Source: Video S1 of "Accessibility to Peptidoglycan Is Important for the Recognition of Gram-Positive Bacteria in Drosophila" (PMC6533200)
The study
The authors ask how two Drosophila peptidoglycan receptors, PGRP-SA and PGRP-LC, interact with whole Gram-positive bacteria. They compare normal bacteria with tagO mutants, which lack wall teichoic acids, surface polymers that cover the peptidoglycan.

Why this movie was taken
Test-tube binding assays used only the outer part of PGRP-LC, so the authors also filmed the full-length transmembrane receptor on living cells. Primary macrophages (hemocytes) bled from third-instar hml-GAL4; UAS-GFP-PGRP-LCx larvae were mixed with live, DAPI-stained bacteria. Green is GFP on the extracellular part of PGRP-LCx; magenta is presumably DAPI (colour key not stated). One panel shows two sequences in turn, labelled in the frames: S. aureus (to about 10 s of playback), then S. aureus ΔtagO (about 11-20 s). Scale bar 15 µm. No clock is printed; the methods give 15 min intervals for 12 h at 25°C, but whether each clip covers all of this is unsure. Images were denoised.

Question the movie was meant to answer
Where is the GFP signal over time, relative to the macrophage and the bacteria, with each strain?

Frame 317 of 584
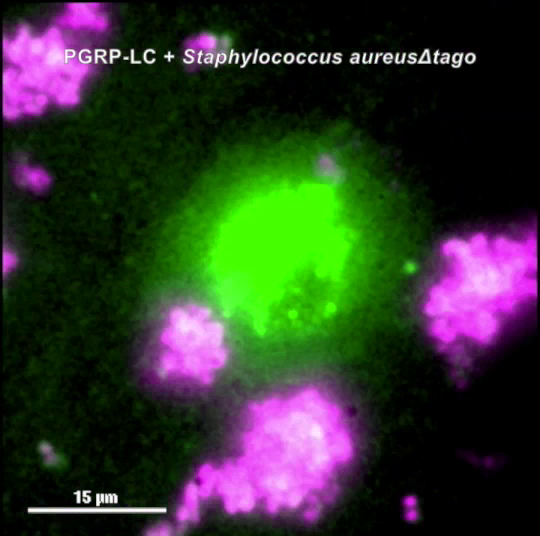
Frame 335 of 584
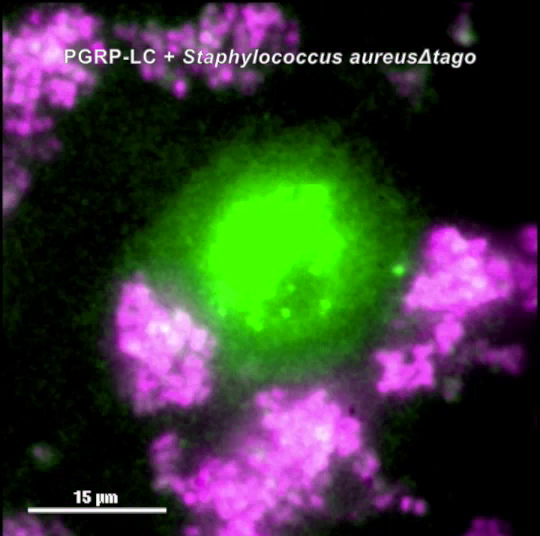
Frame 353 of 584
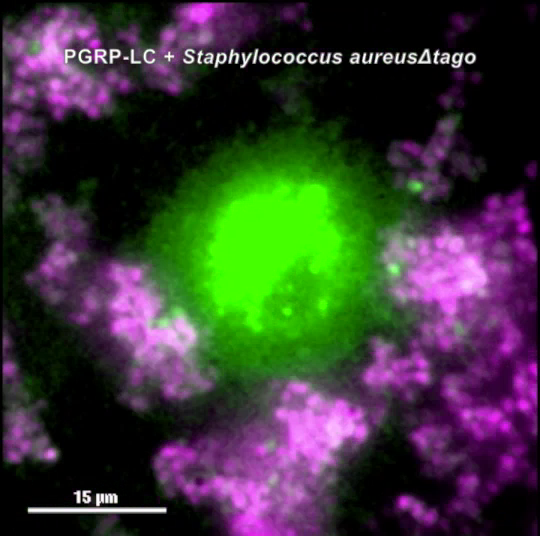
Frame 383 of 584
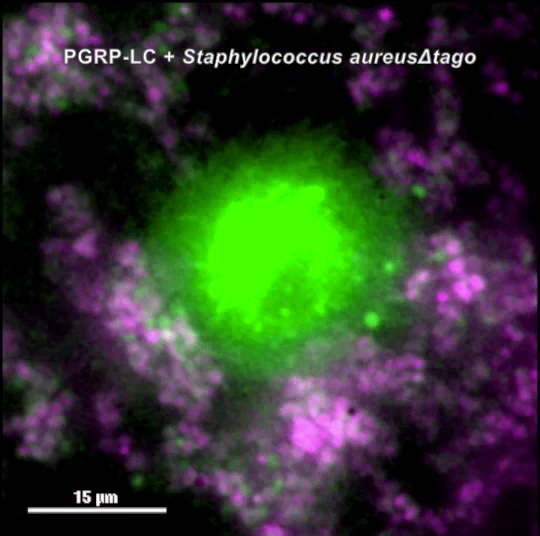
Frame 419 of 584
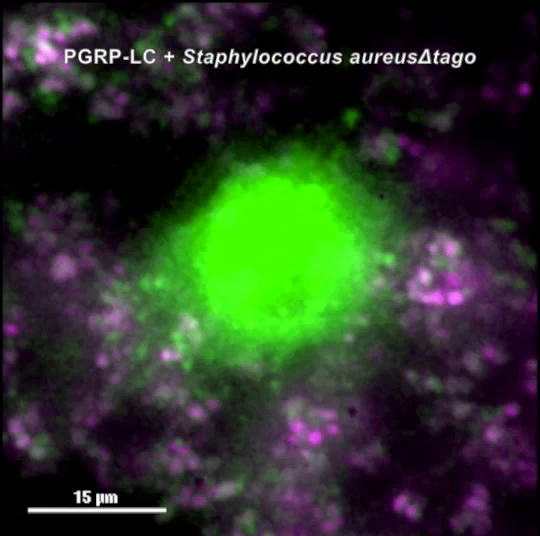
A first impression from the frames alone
Loop-like receptor signal about 2-3 µm across around a dimmer centre among ΔtagO cocci. Seen: the bright patch in the adjacent clump is not a plain blob. Around frames 350-353 it looks like a small loop with a dimmer centre, and around 400-416 an arc remains at the same site. GFP stays while DAPI falls. The notes call this a patch and exclude a continuous rim at the whole-clump level, but a local rim around one or two cocci is not excluded. Inference: PGRP-LC-bearing membrane may wrap individual cocci with exposed peptidoglycan, or a vesicle may have stuck there. Because DAPI is also present in the loop at first, a rosette of overlapping cocci around a gap is a strong alternative. If real, this is the movie's nearest thing to strain-dependent local receptor gathering.

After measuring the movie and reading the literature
Receptor "loop" mostly traces a ring of bacteria
In one bacterial clump beside one macrophage, a small glowing loop mostly traces a ring of bacteria around a gap, partly closed later by receptor spots that match no bacterium; the movie and the paper's figure also give this same field opposite strain labels.

Tests that cannot be run here come first: no raw stacks, no membrane marker, no GFP-free macrophage, no second PGRP-LC movie. One test came out partly against my reading: when the loop is centred on the GFP hole rather than the DAPI hole, GFP and DAPI do not always coincide.

The first reader saw a receptor loop in a clump beside the macrophage and suggested membrane wrapping single cocci. The loop is real, at one site in one clump. Early on it belongs to the bacteria. In 343, 349 and 355, 3 of 3 images, the GFP hole lies at or near the DAPI hole, with median peak offsets of 0.11 µm or less. The paper's sharper panel of this clump resolves about five or six cocci around a gap, and its GFP panel has only a faint patch there.

Later the picture is mixed. At 361, 367 and 379 the strongest GFP hole is a neighbouring spot, between the rosette and green puncta with little DAPI. At 403-415 the GFP ring is clearer than the DAPI ring, closed on one side by such puncta. Around half of GFP spot detections, 52 of 103, lie over 0.6 µm from a DAPI peak, yet spots fall on DAPI peaks more often than random positions do. A wrap around a coccus should have a coccus at its centre: 0 of 10 ring centres lies on a DAPI maximum. A coccus that has lost its stain remains possible, so wrapping is unsupported rather than disproved.

GFP outlasting DAPI is not special to the loop; other bacteria-rich pixels at the same distance from the cell behave alike. Receptor signal on extracellular bacteria is what the authors report and plot, and a related soluble receptor is known to coat S. aureus lacking teichoic acids. That the GFP here is cleaved receptor was not tested by me.

The strain argument has no footing. In both S. aureus fields, 2 of 2, figure and movie carry opposite labels: the movie's ΔtagO field is the figure's S. aureus, and the movie's S. aureus frame 26 is the figure's ΔtagO cell. The match is by eye but detailed. Which is wrong is unknown, and there is one field per strain.

What remains is a minor lead: DAPI-poor GFP spots in one clump, which may be membrane fragments, unstained coated cocci or debris.

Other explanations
1. Membrane wrapping one or two cocci: about 7%. For: GFP outside DAPI in some later images. Against: no ring centre lies on a DAPI maximum, 0 of 10. A coccus that had lost its DAPI inside the late ring cannot be excluded.
2. GFP-bearing vesicles or fragments in the clump: about 40%, as the source of the DAPI-poor spots and so of part of the late loop; compatible with the main explanation. No membrane marker.
3. GFP-coated cocci that have lost DAPI, as the source of the same spots: about 40%; DAPI falls across the clump.
4. Bleed-through or autofluorescence: may add early signal. Pure bleed-through is disfavoured because patch G fell about 9% while B fell about 45%, with saturation and display limits; no GFP-free macrophage control found.
5. Denoising/compression: shapes fine edges, but cannot create the gap seen in the figure panel too.
6. Strain effect: untestable; one field per strain and conflicting labels.

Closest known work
PMC6533200 (opened): nearest; same cell and clump, reports GFP-PGRP-LCx on extracellular bacteria. Not in the passages read: the rosette, the DAPI-poor spots at this clump, or the label conflict.
PMC3228820 (opened in passages): purified mCherry-PGRP-SA on S. aureus; blocking teichoic acid synthesis spreads binding over the whole cell surface, otherwise often at the division site. Differs: soluble other receptor, no macrophage; shows receptor signal outlining cocci is expected.
Schmidt et al. 2011: not opened, known only as cited: FLAG-PGRP-LCx detachment from S2 cells with live Gram-negatives.
PMC3972680 (search hit, not opened): phagosome markers in Drosophila hemocytes.
Left as new: nothing biological that is established.

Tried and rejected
The DAPI-centred profile alone made agreement look complete; the GFP-centred repeat did not, and the claim was narrowed. Ring counting was too permissive: 91-147 other dim-centred spots per frame, some at fixed pixels such as (198,482) and (352,410), probably specks; so I do not claim loops elsewhere. It did detect a synthetic ring. First same-radius control used a wrong cell centre, redone in a check. Strain comparison not attempted: the S. aureus sequence is blurrier and its label disputed. Scripts could not reach figure pixels, so no computed registration.

